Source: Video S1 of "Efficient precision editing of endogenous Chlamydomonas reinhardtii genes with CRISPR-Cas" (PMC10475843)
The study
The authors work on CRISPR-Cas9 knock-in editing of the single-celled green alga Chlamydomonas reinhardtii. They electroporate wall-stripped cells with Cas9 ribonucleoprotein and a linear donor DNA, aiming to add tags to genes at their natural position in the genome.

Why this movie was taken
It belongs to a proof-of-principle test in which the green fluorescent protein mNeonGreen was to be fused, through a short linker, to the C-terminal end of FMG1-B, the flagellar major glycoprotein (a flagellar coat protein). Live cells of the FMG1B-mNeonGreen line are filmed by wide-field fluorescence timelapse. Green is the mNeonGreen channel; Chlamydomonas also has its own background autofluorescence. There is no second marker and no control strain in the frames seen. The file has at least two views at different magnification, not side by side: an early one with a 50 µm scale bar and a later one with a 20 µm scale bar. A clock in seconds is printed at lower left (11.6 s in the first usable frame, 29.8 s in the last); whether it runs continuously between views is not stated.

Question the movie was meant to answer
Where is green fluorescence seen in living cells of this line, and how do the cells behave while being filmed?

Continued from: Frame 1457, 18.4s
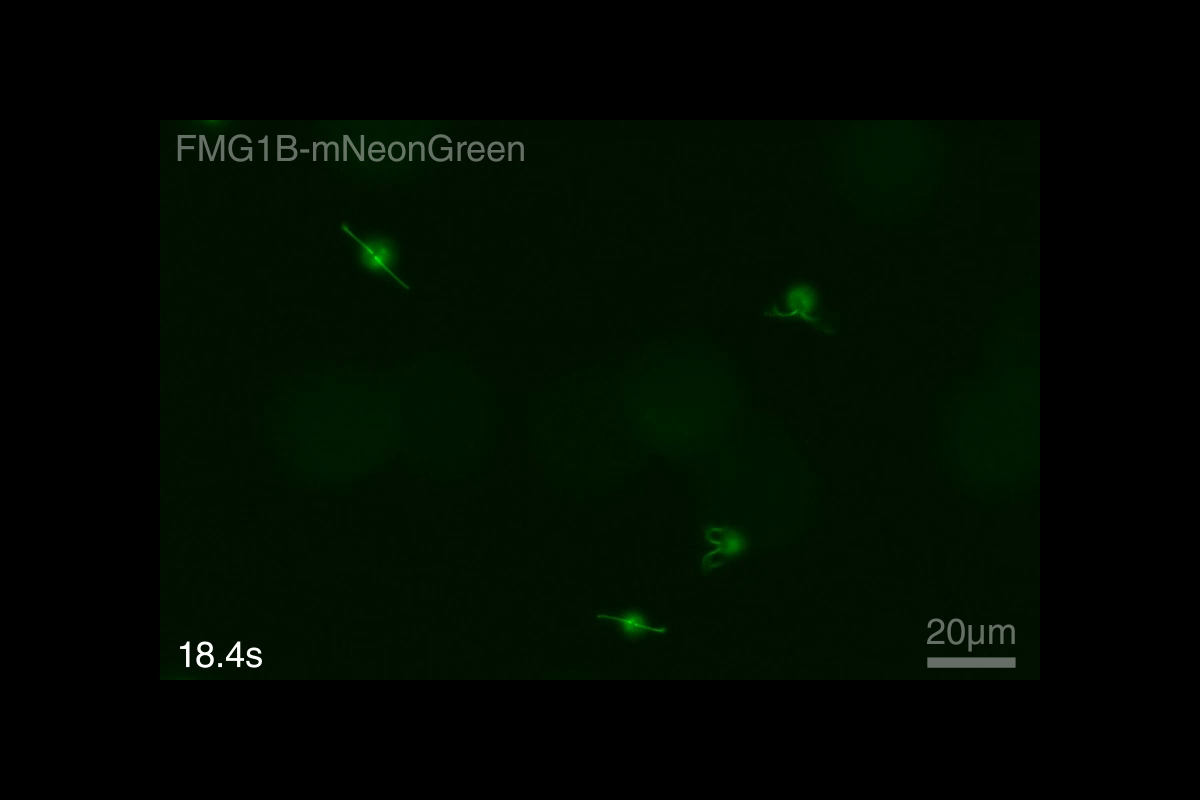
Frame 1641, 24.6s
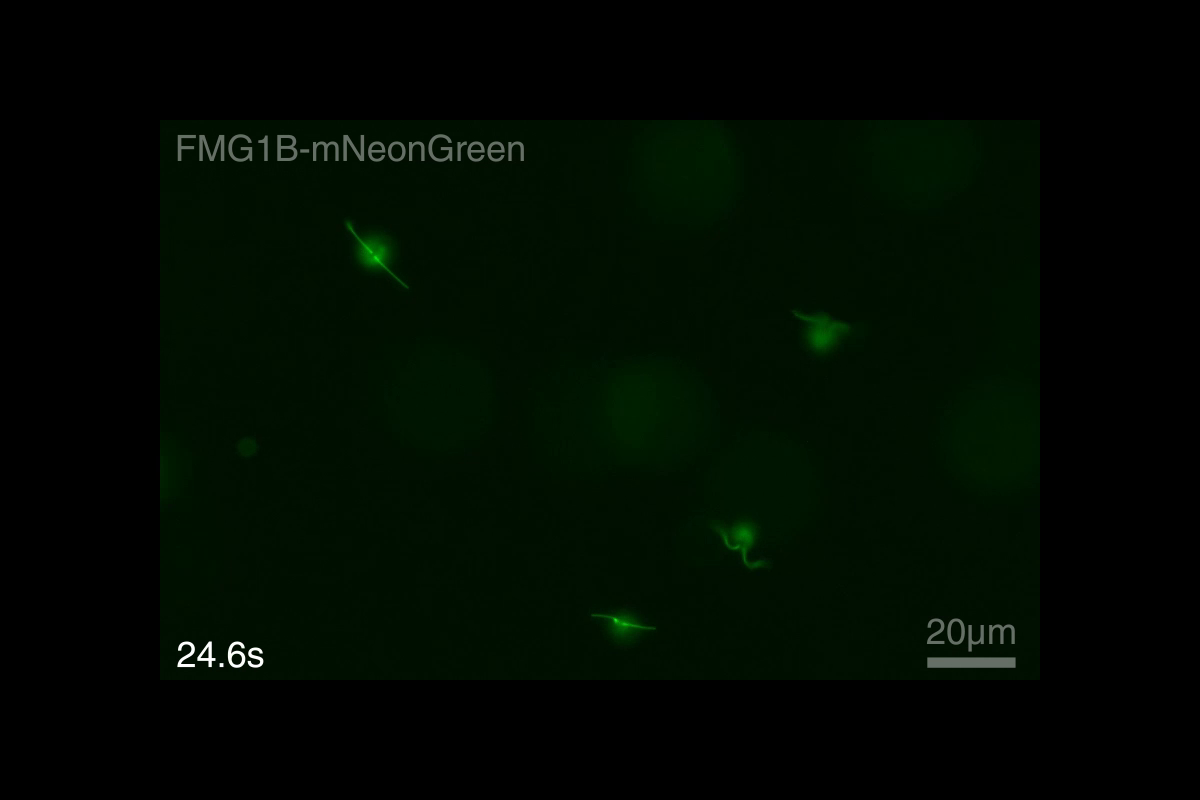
Three of the four cells now change state. The long-circling cell keeps turning clockwise until about 22.5 s, then stalls: its heading stays within about 45° and its body within about 1 µm, though a 4 s period should have carried it half a turn further. Its flagella still change shape, from loops to a faint fan to S-curves, so they are bending without net turning, perhaps because they have caught the glass or their thrust has become balanced.

The recently released cell reverses its turning. At about 22.9–23.2 s its body blurs out of focus and reappears on the other side of its flagella; from then on it turns counterclockwise, on a wider arc of roughly 7 µm radius and at about 10 µm/s, twice its earlier speed. Its sharper flagellum leads the turn both before and after. The cell has therefore probably flipped over, so that the same unequal thrust is now seen from the opposite face, and lost whatever restrained it.

The lower spread cell is disturbed from about 23.9 s. One flagellar tip is drawn in by about 3 µm while the other moves out only about 1 µm, and the body swings several micrometres toward one tip, then back. The two tips do not move together, so this is loss of the flat posture, not gliding. FMG1-B-mNeonGreen remains visible along the flagella throughout.

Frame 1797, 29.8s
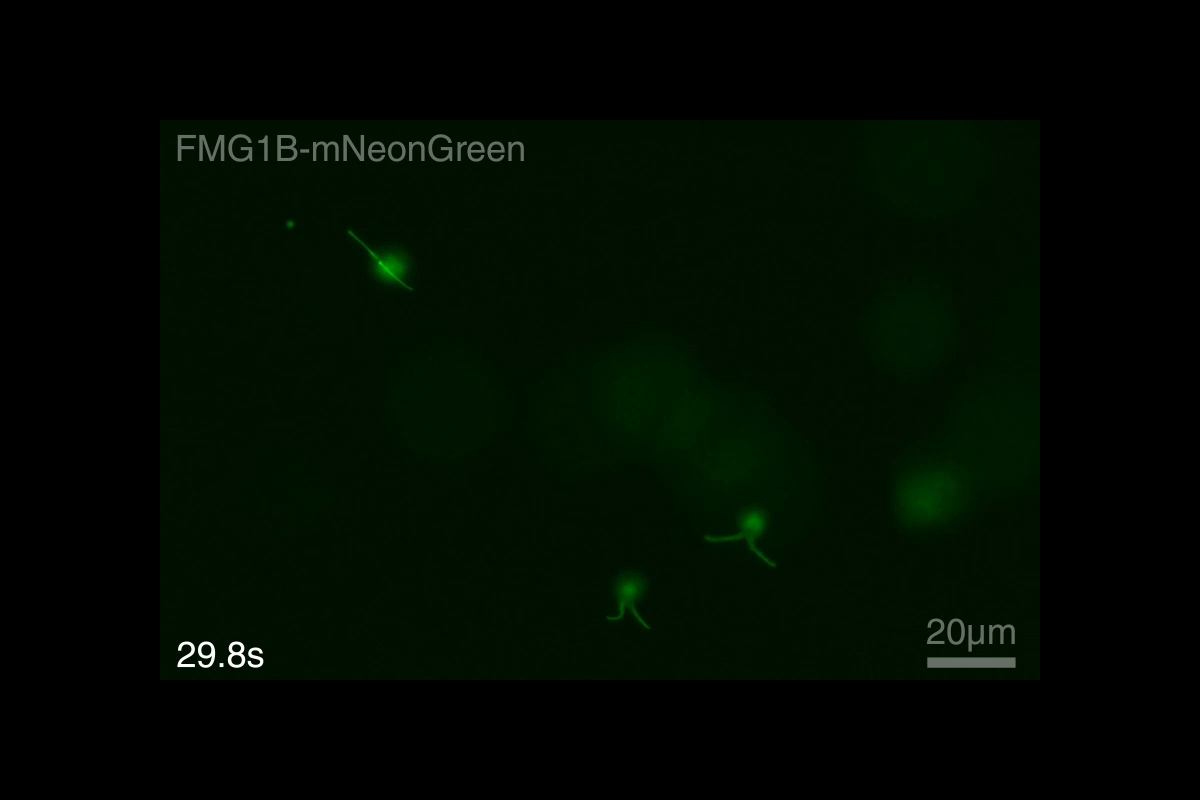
A second surface-held cell gives up the spread posture, but this one keeps hold of the glass. The lower cell's body swings across its flagella at 24.8–25 s, then rocks from side to side over about 4 µm several times a second, while both flagellar tips stay nearly fixed. The outer parts of the flagella are therefore probably still attached while the inner parts bend and lever the body about. The body moves about 7 µm off the old flagellar axis, with both flagella now leaving one end, and the rocking fades after about 28 s. Letting go is thus not all-or-none.

The stalled former circler keeps its heading and shifts only about 3 µm while its flagella change between S-curves and wider arcs. Both cells' flagella look sharp where a swimmer's blur, suggesting slower beating or partial surface contact.

The first released cell continues around its wider counterclockwise arc, flagella leading, then speeds up after 28.7 s. It travels about 24 µm in the last 0.7 s while growing steadily more diffuse, so it swims off and out of the focal plane: a complete release.

The upper-left cell stops flipping its flagellum after about 26 s. Its body then shifts about 4 µm toward one tip while the flagella creep only 1–2 µm the same way, mostly a tilt of the body with at most a short, slow glide. FMG1-B-mNeonGreen persists along the flagella in every posture.

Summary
Chlamydomonas uses the same two flagella to swim and to hold surfaces. FMG1-B, known from other work as the main flagellar coat glycoprotein, carries mNeonGreen in this line. In the wide view (0–30.0 s), cells swim through the focal plane throughout at a median of about 80 µm/s with no slowing. Their tapered, bright end almost always points forward, as flagella should, while fainter cells and small fragments mostly drift.

In the closer view (clock restarted, 0–29.8 s), flagella are labelled along their visible length. Three cells start spread on the surface, while a fourth beats and circles clockwise about every 4 s, stalling near 22.5 s. The upper-left spread cell repeatedly folds one flagellum back while the other holds. The right-hand cell creeps slightly, flicks a flagellum, lets go at about 7.5–8 s and turns clockwise on the spot. It flips over near 23 s, turns counterclockwise on a wider arc, and swims out of focus by 29.8 s. The lower cell loses the flat posture from about 24 s but its flagellar tips stay put. No sustained fast gliding occurs, and the flagella stay bright.

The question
The movie answers this partly. Fluorescence clearly lies along both flagella, in spread cells (0.0, 6.2 and 18.4 s, closer view) and bending ones (18.4 and 29.8 s), and at the leading end of swimmers (wide view). Cell bodies glow more diffusely, and without a control strain autofluorescence cannot be separated from FMG1-B in the secretory pathway. Membrane placement is not resolved, and the images cannot prove correct integration or full-length fusion.

Behaviour is clearer: cells swim throughout the wide view, while others adhere, circle, rock and leave the spread posture in the closer view. The line is therefore capable of vigorous beating, normal-looking swimming and adhesion, but unimpaired performance is untested without wild-type cells.

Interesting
Adhesion with little gliding: spread cells hold on for many seconds, with one creeping only about 1–1.5 µm in 6 s. Typical gliding is about 0.9–1.5 µm/s (PMC3679542). The cells may have been pausing, or opposing pulls in the two flagella may cancel. A fault in the tagged protein is a weaker explanation, since cells lacking both FMG1 isoforms still glide and adhere more strongly (PMC12021028). Confidence is low, with three cells. Test: compare gliding and detachment force in tagged, parent and FMG1-null cells.

Stepwise release: one flagellum can lift many times while the other holds the cell; the right-hand cell left only after both swung forward, and the lower cell rocked with its tips still fixed. Contacts probably detach piecemeal. Confidence is moderate for the sequence, low for the mechanism; blue light is known to promote adhesion (PMC7759384), so release here is notable. Test: image contacts by TIRF while varying light colour and intensity.

Turning direction: one cell turned clockwise, flipped over, then turned counterclockwise, its sharper flagellum leading both times. The reversal may simply be the same thrust asymmetry seen from the other side. Confidence is moderate for the flip, low for which flagellum is weaker. Test: high-speed imaging with the eyespot visible to identify each flagellum.

